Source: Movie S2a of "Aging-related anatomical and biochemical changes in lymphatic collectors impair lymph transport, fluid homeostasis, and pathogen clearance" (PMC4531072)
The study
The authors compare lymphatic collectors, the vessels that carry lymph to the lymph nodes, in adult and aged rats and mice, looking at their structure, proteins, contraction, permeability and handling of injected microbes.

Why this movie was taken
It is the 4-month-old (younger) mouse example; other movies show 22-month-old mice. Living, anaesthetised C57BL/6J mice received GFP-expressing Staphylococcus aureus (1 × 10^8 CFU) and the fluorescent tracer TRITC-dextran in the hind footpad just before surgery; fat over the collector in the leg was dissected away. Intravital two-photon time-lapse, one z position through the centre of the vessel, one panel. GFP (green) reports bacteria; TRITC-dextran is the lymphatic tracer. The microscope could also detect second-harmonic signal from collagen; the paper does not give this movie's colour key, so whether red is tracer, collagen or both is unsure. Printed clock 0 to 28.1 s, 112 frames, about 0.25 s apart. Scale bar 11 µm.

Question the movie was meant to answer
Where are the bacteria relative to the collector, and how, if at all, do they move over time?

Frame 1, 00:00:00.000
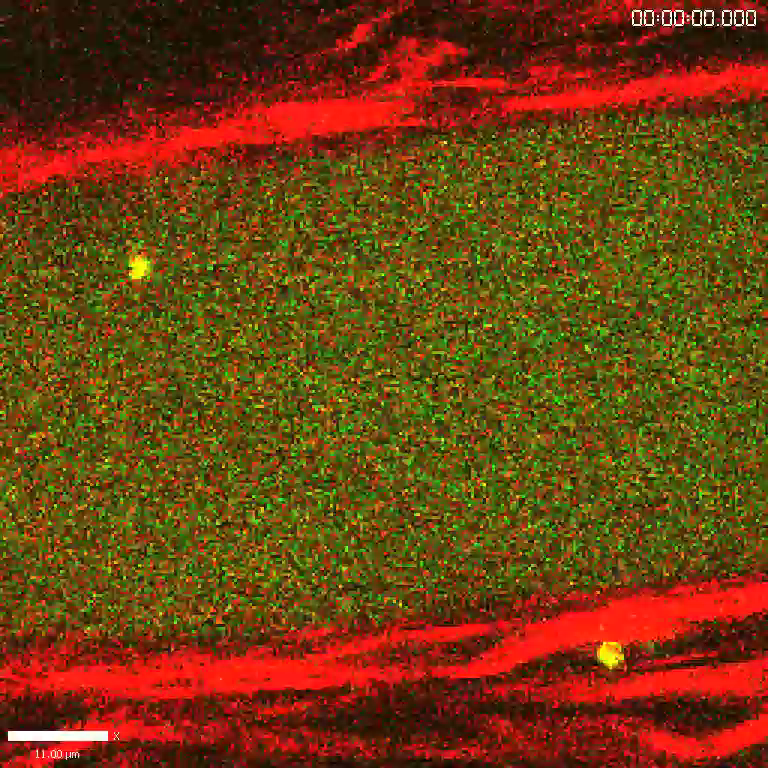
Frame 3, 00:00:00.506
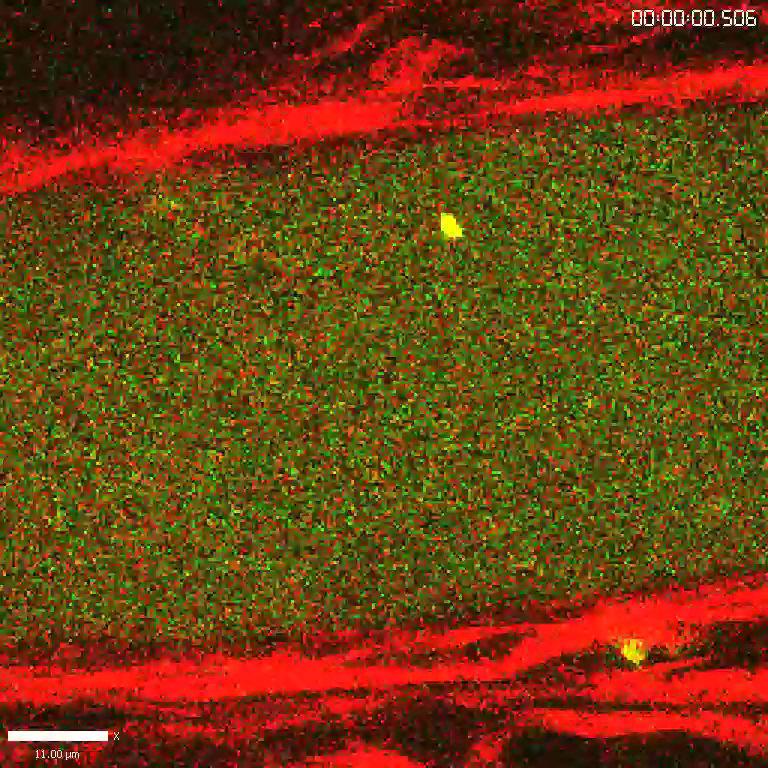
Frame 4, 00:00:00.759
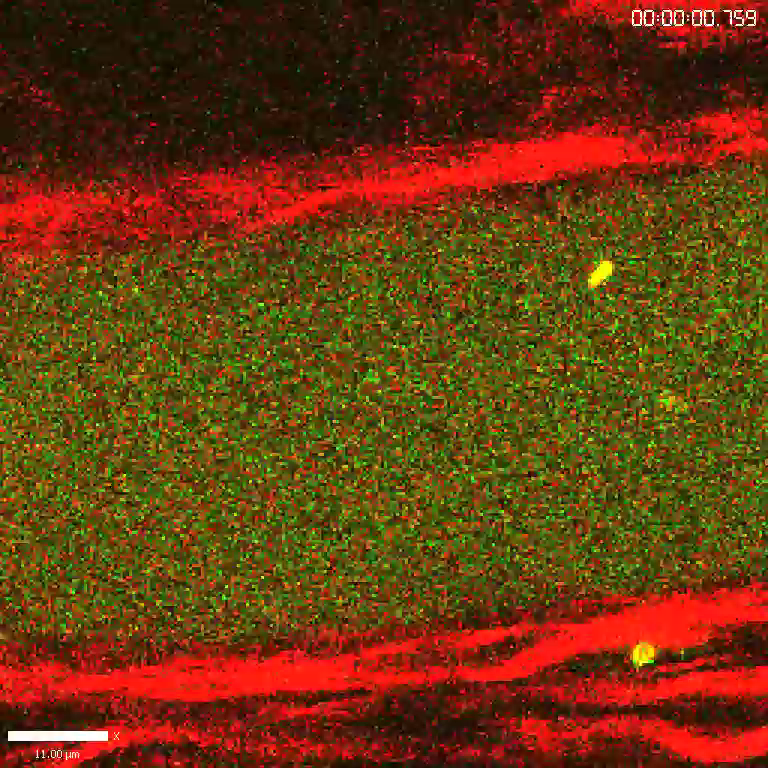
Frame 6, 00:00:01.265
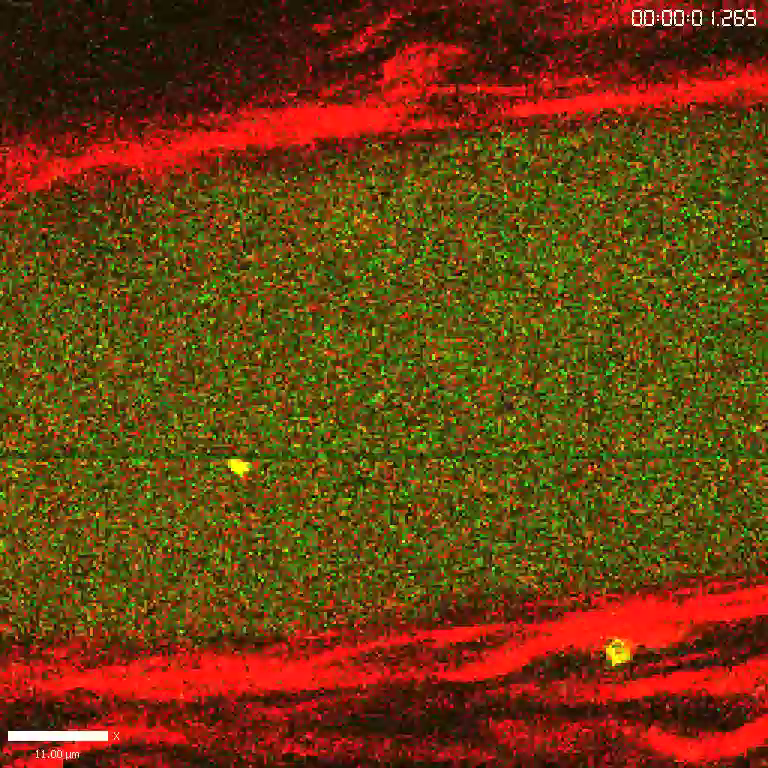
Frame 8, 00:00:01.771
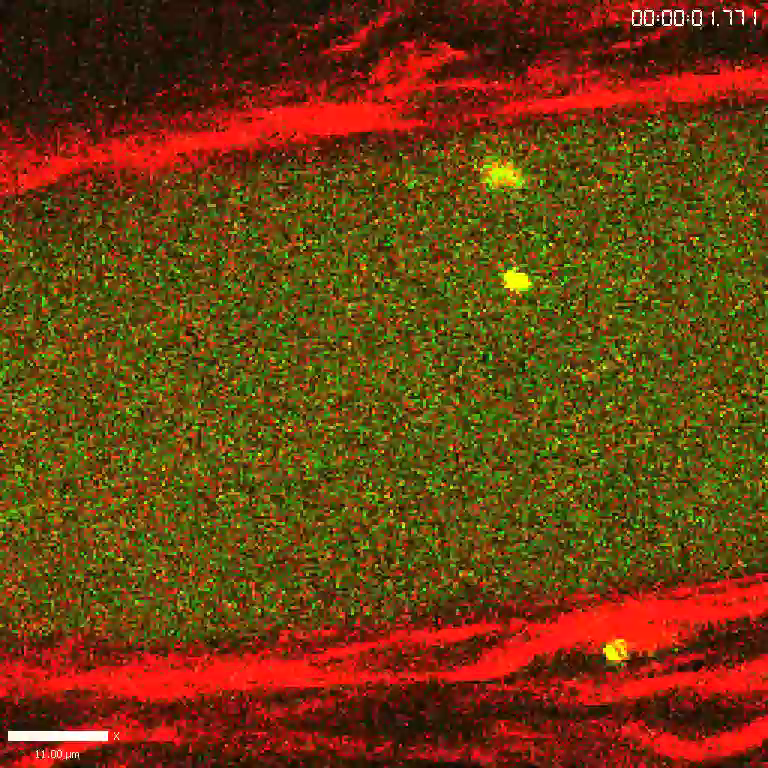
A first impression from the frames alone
Most GFP-positive bodies travel in one half of the collector, and none is seen near the wall beside the outer body. Seen: about 15 of the distinct lumen bodies in the sheets travel between the midline and one wall, including all slow near-wall bodies and all large ones. Only about three or four run at or just beyond the midline toward the other wall (frames 4, 6-7, 102, 112), and none lies closer than about 15 µm to it. Slow near-wall bodies are sampled more often, but that bias should act equally on both sides. Established knowledge: flow of tens of µm/s in a 55 µm vessel has a Reynolds number far below 1, and micrometre-sized particles diffuse little across streamlines, so an uneven entry pattern persists downstream. Inference: bacteria may enter through a tributary, or pass a valve or bend, on one side, so that neighbouring streams of lymph stay unmixed. Settling under gravity or a tilted optical plane are alternatives. It would mean that endothelium on the two sides meets very different numbers of bacteria.

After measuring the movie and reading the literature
Bacteria ride one side of a lymph vessel
In one young mouse's leg lymph vessel, 30 of 34 drifting bacterial bodies passed through the same half of the channel in 28 seconds and none came near the opposite wall, whereas in the recordings of two aged mice both sides carried bacteria; the cause is untested.

What could not be tested comes first. The cause needs a view of upstream junctions and valves, other depths and a longer recording; this movie has one plane, one field and 28 s. The repeat in other vessels came out negative: 0 of 2, both from aged mice (S2b 38 to 52 tracks, S2c 16 to 19). The other young-mouse movie shows no countable bacteria.

What is seen is clear. GFP bodies drift through this collector, and 30 of 34 passages lie in the half next to the wall opposite the stationary outer body. Four run just beyond the midline, and none of 34 enters the last 30% of the width. Counted as body-frames, it is 75 to 7.

The sparse side is not a blind side. Real bodies pasted there were recovered 94-96% of the time, as elsewhere, and tracer brightness is nearly symmetric. Signals hugging the lower wall appear only when tissue jerks expose brighter lumen. Nor does that side look stagnant: a body at 64% of the width moved at 109 µm/s, one at 32% at 101 µm/s. That is a single lower body, and a later pair (28% and 52%) does not fit a symmetric parabola as well.

How strong is the bias? A uniformly loaded parabolic flow would send 22% of passages through each outer 30%; I counted 71% and 0%. But bodies arrive in clumps. Treating bursts as the unit, p runs from below 0.001 to 0.25 as bursts are grouped more widely, and the last third of the movie is only 3 to 2. So the count is real, while its persistence is uncertain.

My preferred explanation, at about 45%, is that bacteria entered on one side upstream and the laminar stream mixed little. Established physics allows it: inertia is negligible and bacteria hardly diffuse across, while dextran evens out quickly. Most linked bodies kept their lateral position while crossing. This is inference. Clumped arrival (30%) and a depth layer cut by a tilted plane (18%) remain open; the two walls are not equally sharp. Settling should act in depth under this upright microscope.

The paper uses the movie to show transit only. Its Fig 5 and Fig S1 are static images or isolated vessels, and none counts position across the lumen. One-sided particle profiles after branches are known for red cells (PMC10767057). Ten searches found no report for bacteria in a collector. What is left as new is one example, in one vessel.

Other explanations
1. Short sample with clumped arrival, about 30%. For: burst-level p reaches 0.06-0.25 with wide grouping, last third 3 to 2; S2b swings in 7-s blocks (37 of 95 detections in the upper-wall third, then 1 of 70). Against: p 0.004 with 11 bursts; S2b over 28-s windows stays at 39-41% upper.
2. Depth layering met by a tilted or off-centre plane, about 18%. For: blurred slow bodies in frames 65-72. The inner-edge slope differs between walls (10 and 16 grey levels per px), so unequal sectioning is possible; I no longer count wall sharpness against it. Against: tracer fills both sides alike. The microscope is upright, so settling should run in depth, not across the image, unless the leg was tilted.
3. Detection, display or wall-motion artefact, under 3%: checks.
4. Stagnant sparse half, about 2%: f 0.64 body is fast, one measurement.
5. Active attraction or an age effect, about 2%: lateral positions are kept; one young vessel cannot test age.

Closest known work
Nearest opened: PMC10767057 (passages): red cells after a microfluidic bifurcation are skewed to the inner wall, and asymmetries propagate through successive bifurcations. Same: one-sided particle profile at negligible inertia. Differs: dense blood in an artificial diverging channel. Left as new: one in vivo example with sparse bacteria in a lymphatic collector.
PMC11141778 (passages): simulated single cells in a valved lymphatic; no population side bias seen. PMC8357335 (passages): micro-PIV in isolated lymphatics, allows for asymmetric velocity profiles; not particle concentration. PMC8161367 (passages): review, passive transport in collectors. PMC11837973 (word search only): no match. PMC4531072 is the source.

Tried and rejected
Threshold hits above f 0.86: wall-jerk artefacts. A lower threshold in the lower half gave mainly noise-level blobs besides known bodies in the visible, truncated output. The naive p of 6e-6 is not accepted, because arrivals are clumped. The Fisher comparisons with S2b (p 2e-6) and S2c (p 3e-4) share that fault and confound age with vessel, so they are not read as an age effect. Automatic links in S2b/S2c may contain errors; raw detections are also spread over the whole lumen. Equal wall sharpness as evidence against tilt was withdrawn after a check.

